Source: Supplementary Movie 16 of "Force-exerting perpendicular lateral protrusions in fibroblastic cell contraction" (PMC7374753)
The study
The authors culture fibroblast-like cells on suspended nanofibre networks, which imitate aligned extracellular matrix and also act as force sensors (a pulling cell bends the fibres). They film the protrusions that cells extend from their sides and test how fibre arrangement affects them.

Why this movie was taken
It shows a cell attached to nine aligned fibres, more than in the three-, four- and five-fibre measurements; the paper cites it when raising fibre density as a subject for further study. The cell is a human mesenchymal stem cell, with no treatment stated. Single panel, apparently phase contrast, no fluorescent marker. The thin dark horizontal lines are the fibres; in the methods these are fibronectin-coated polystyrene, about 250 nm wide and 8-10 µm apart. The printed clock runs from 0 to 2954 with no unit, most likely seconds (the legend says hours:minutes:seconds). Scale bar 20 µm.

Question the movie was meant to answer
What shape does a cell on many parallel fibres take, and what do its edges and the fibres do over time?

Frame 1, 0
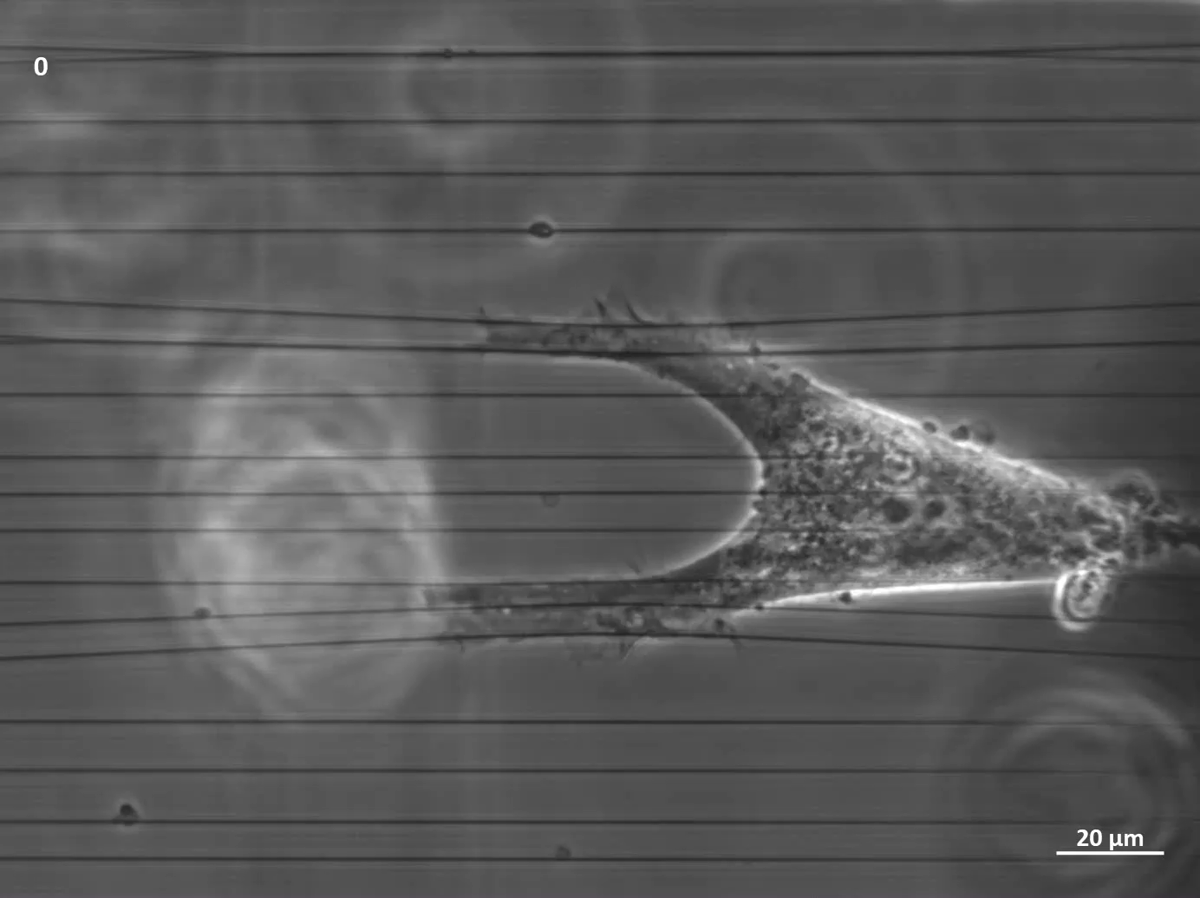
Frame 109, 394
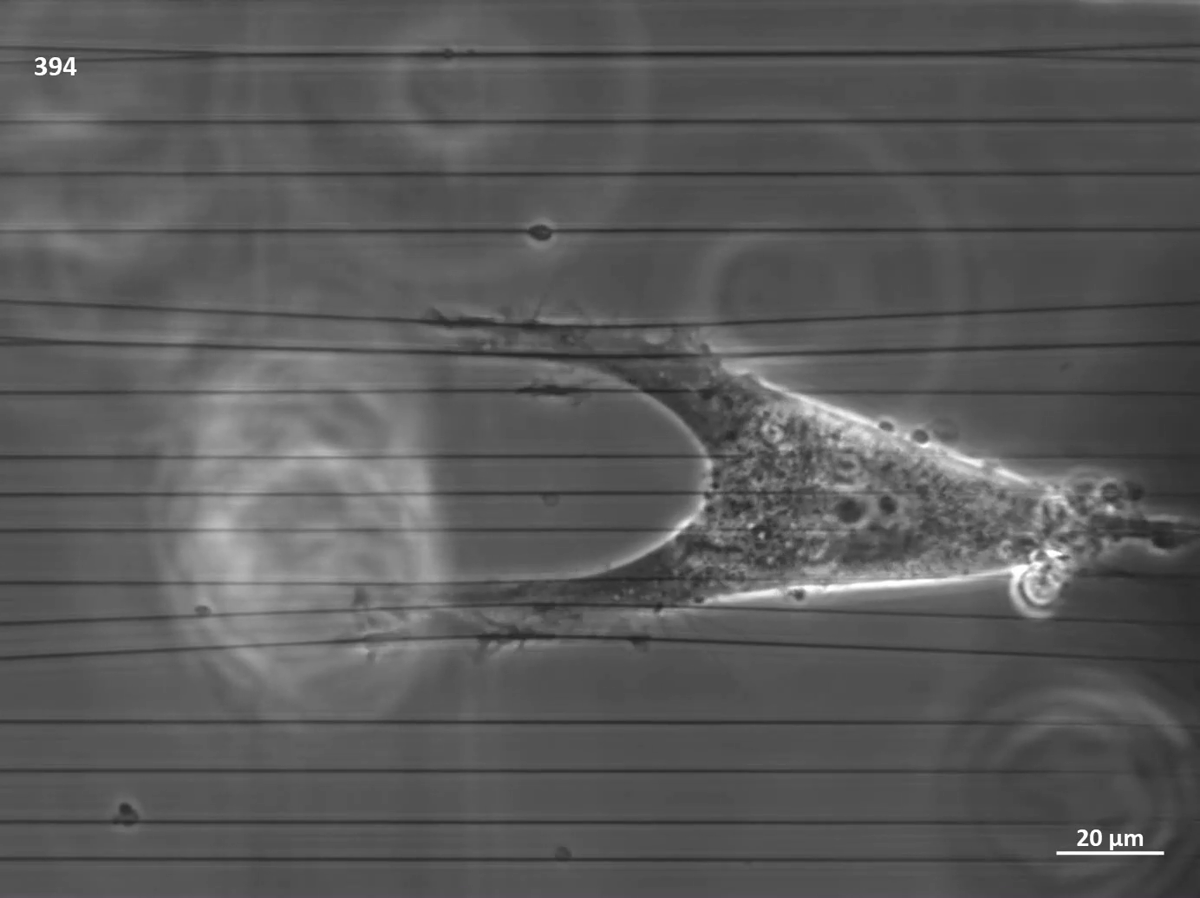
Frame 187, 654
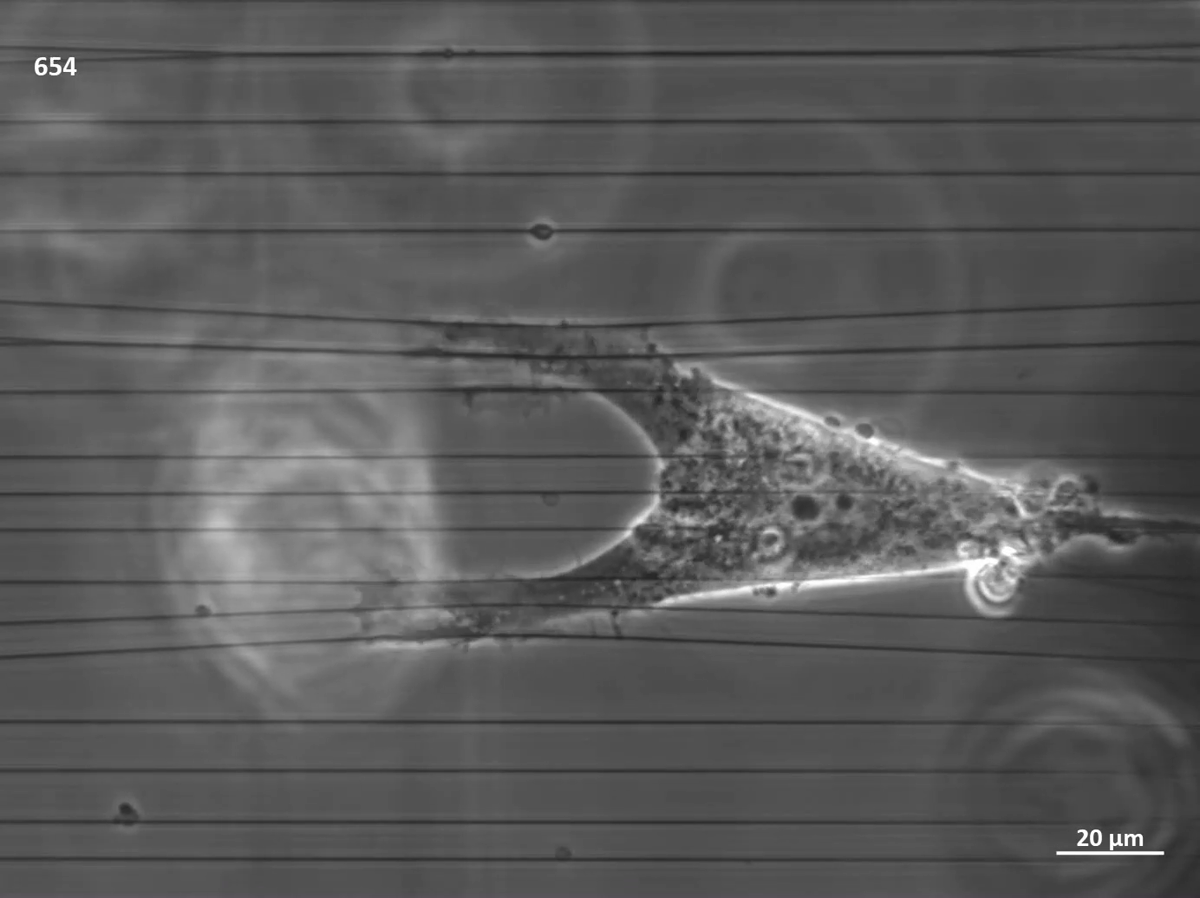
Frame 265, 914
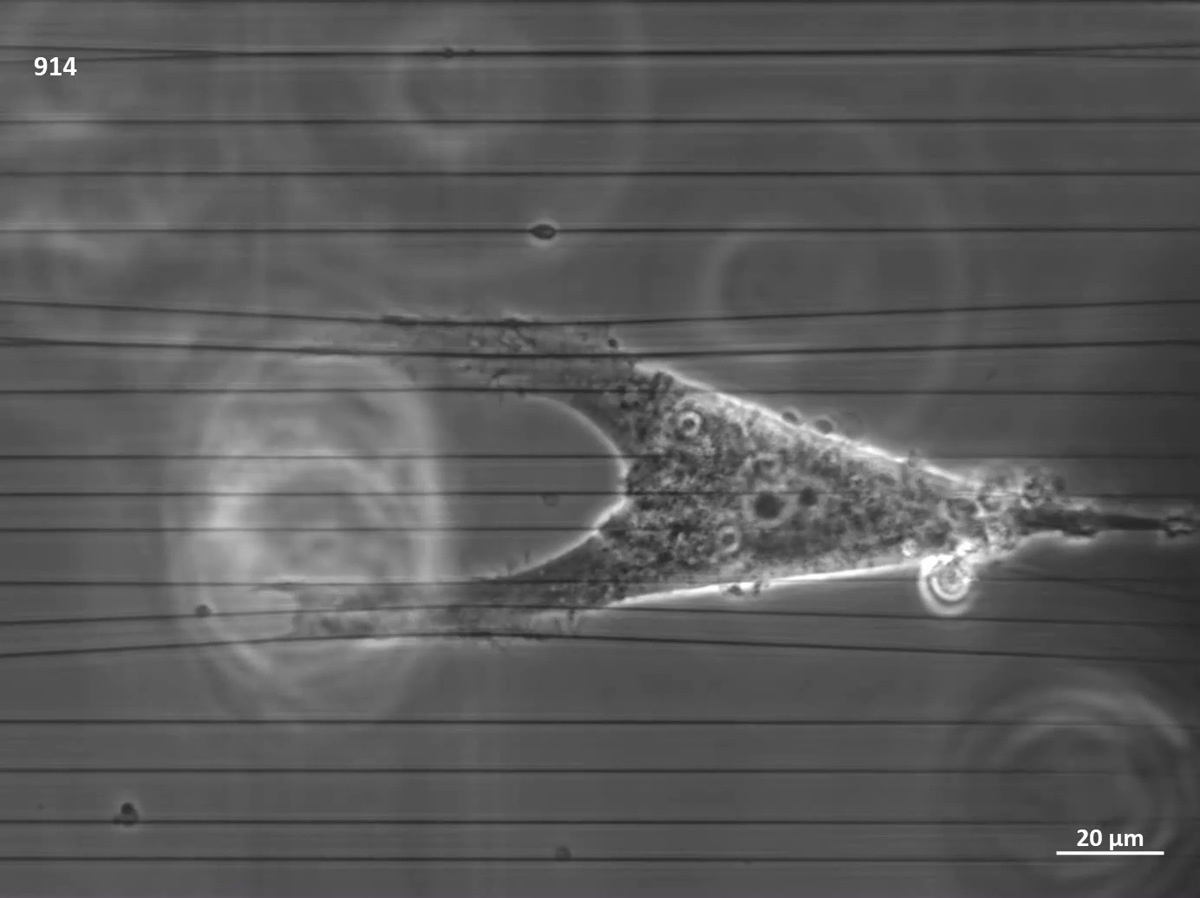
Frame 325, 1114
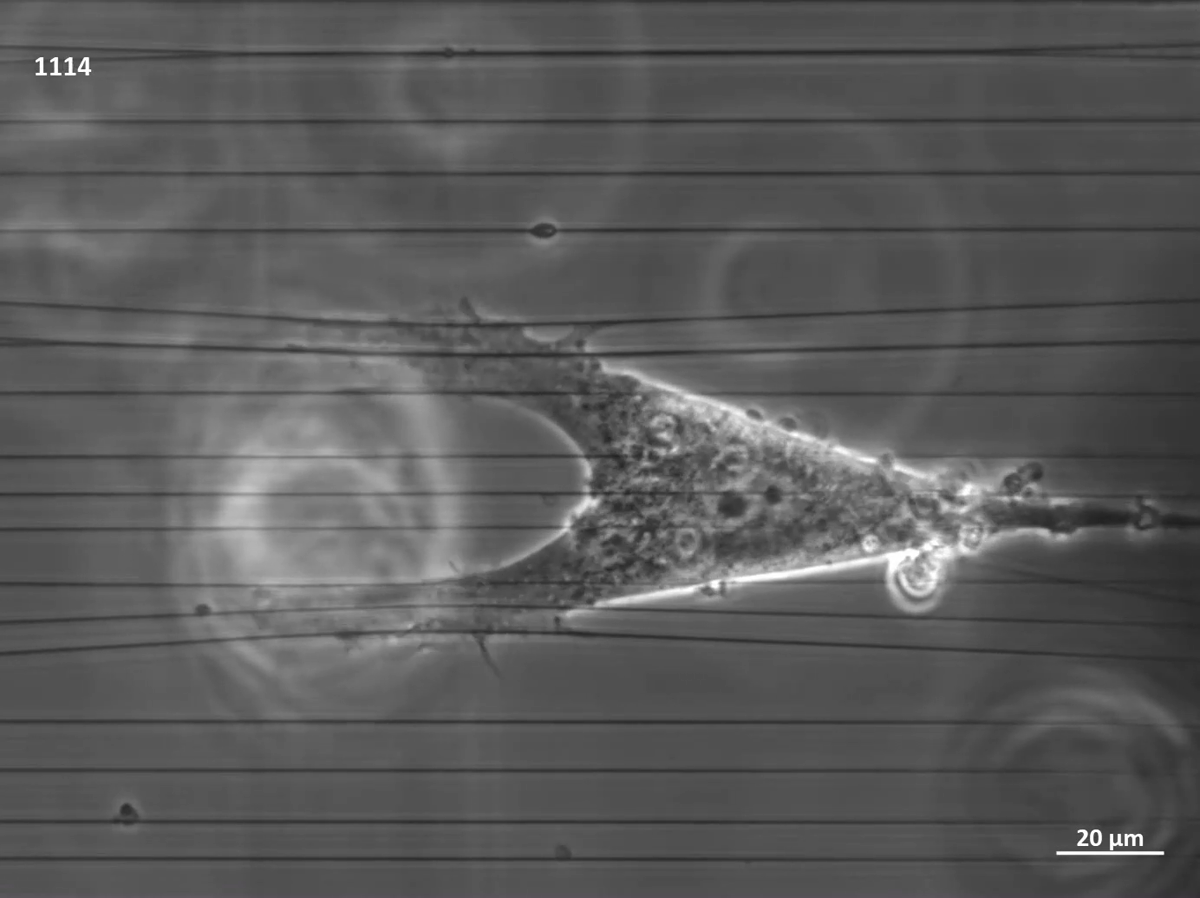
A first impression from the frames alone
By pulling its outer fibres inward, the cell may put the next fibre beyond the reach of its own spikes. Seen: outer spikes reach about 8-9 µm, while the next free fibre is about 16-18 µm away beside the arms. Spikes never visibly bridge, yet the upper arm does catch a fibre on its inner side, where the gap is smaller. Background: nominal spacing is 8-10 µm, close to spike length. Inference: inward bowing widens the outside gap, so contraction may limit recruitment of further fibres and help set cell width. This would be a mechanical negative feedback that the background does not describe.

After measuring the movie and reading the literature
Pulled-in fibres widen gaps; reach limit unsupported
In one filmed stem cell, fibres pulled inward leave a gap to the next free fibre that its short spikes never cross, but a second stem cell in the same study does bridge a similarly pulled-open gap, so the idea that pulling stops a cell from catching more fibres is not supported as a rule.

The proposed feedback, that pulling outer fibres inward limits recruitment, was not tested by any perturbation here, and the cross-check that could be run went against it: in 2 of 2 informative companion movies, cells with bowed fibres still capture a neighbour.

The observation itself holds, for one cell on both sides. At the top of the bow the gap to the next free fibre is 18.1 µm above and 16.7 µm below in the first frame. It is smaller where the fibres are less bent, 12.1 and 10.7 µm at the right edge late in the movie. The straight outer segments swing about a fixed point as the cell moves, and their slopes give an estimated unbent gap of 10.7 and 9.0 µm; the left side agrees only if the stated 350 µm support spacing is assumed, and an unconstrained left fit was uninformative. By this taut-string estimate the gap widens 1.7-1.9 times.

The spikes are short. The longest reach in any frame was 9.6 µm above and 8.3 µm below, typically 1.5-3 µm, and at most about half the local gap (by eye). The free neighbours did not move, so none was loaded.

Several results count against the interpretation. The inner fibre that the upper arm 'catches' already runs through the body at frame 1 as one of nine; a ruffle crosses 8-9 µm to it but adds no fibre. Even the unbent gap slightly exceeds the longest spike, so relaxing the bow would not obviously permit capture. In Movie 1, another human mesenchymal stem cell spans a gap bowed open to 14.2-14.5 µm, from 9.7-10.0 µm near the support, and the twine becomes a broad protrusion. In Movie 15 a cell with bowed fibres captures a fifth one across about 12-16 µm. Fig. 5a plots many twines over 15 µm, and Fig. 3 shows twines leaving bowed base fibres.

Seen: a widened gap, short spikes, no outer capture. Untested: why. Short spikes, a wide gap and a short recording suffice. A softer version, bow lowering the odds of capture, is not excluded: Movie 15's wider lower gap was not bridged in sampled frames, but that is one side of one cell.

The source paper, the nearest work opened, reports deflection, twine length and spacing effects and stresses spread onto more fibres; what is left is a gap-versus-reach measurement in one cell. Figs 1, 2 and 4 and two supplements stayed unopened because the calls ran out; other papers were seen as abstracts only.

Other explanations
1. Contraction-set limit on recruitment (the reader's negative feedback). For: gap widened 1.7-1.9 fold by estimate; no outer capture on 2 of 2 sides; Movie 15 captures on its narrower side and not, in sampled frames, on its wider side. Against: capture across a bowed gap in 2 of 2 informative movies; Fig. 3 and Fig. 5a; rest gap still above reach. As a width-setting mechanism 0.07; as a modest bias on capture odds 0.2.
2. Spikes on this cell are intrinsically short (state, stage, nine-fibre load), whatever the gap. For: median 1.5-3 µm, against twines mostly 5-23 µm in Fig. 5a (which counts a different, selected population). Against: cannot be separated from gap in one cell. 0.5, compatible with the best explanation.
3. Short observation. For: about 49 min here, while Movie 15's fifth-fibre capture came after roughly 75 min. Against: Movie 1 already has its twine at time zero. 0.4, compatible.
4. Missed thin or out-of-plane twines. For: Movie 1's bridging twine is faint. Against: free neighbours not deflected, though a non-loading contact would not deflect them. 0.1.

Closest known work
PMC7374753 (opened; the only relevant paper opened): same system, bowed base fibres, spacing effect and twine lengths. It presents contraction as promoting spread onto more fibres. Left as new: only the measured outer gap against spike reach in one nine-fibre cell, and the suggestion, untested, that bow lowers capture odds.
PMC5668372 (abstract only): platelets pull fibrin fibres transversely and densify the network; recruitment, no outer-gap limit.
PMC9443471 (abstract only): cells on suspended single, doublet and multiple fibres; about nuclei.
PMC9280074 (abstract only): model of force spread in fibre networks; no spikes or capture.
Cell-mediated fibre recruitment work is recalled only; the id tried was an unrelated paper (PMC4650672).

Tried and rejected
Apparent 12.1 µm reach at x about 731: in a defocused ring zone, dropped; even if real it is below the gap there. Left-side rest-gap regression without the 350 µm constraint: uninformative. Movie 1 tracking in checks locked onto the letterbox edge at y 475; redone with bounded tracking. Movie 15 capture distance: halo hides the outer fibre; free fibre at y 172 and dark cell edge at y 195-203 give about 12-16 µm, and about 15 µm along the oblique twine. MOESM7, expected to be the MEF movie, is labelled HeLa: a single-fibre cell capturing a neighbour, no bow test. MOESM11: twine crosses at least about 9 µm, root unclear. Inner-side catch as a size-matched control: rejected, fibre already held.

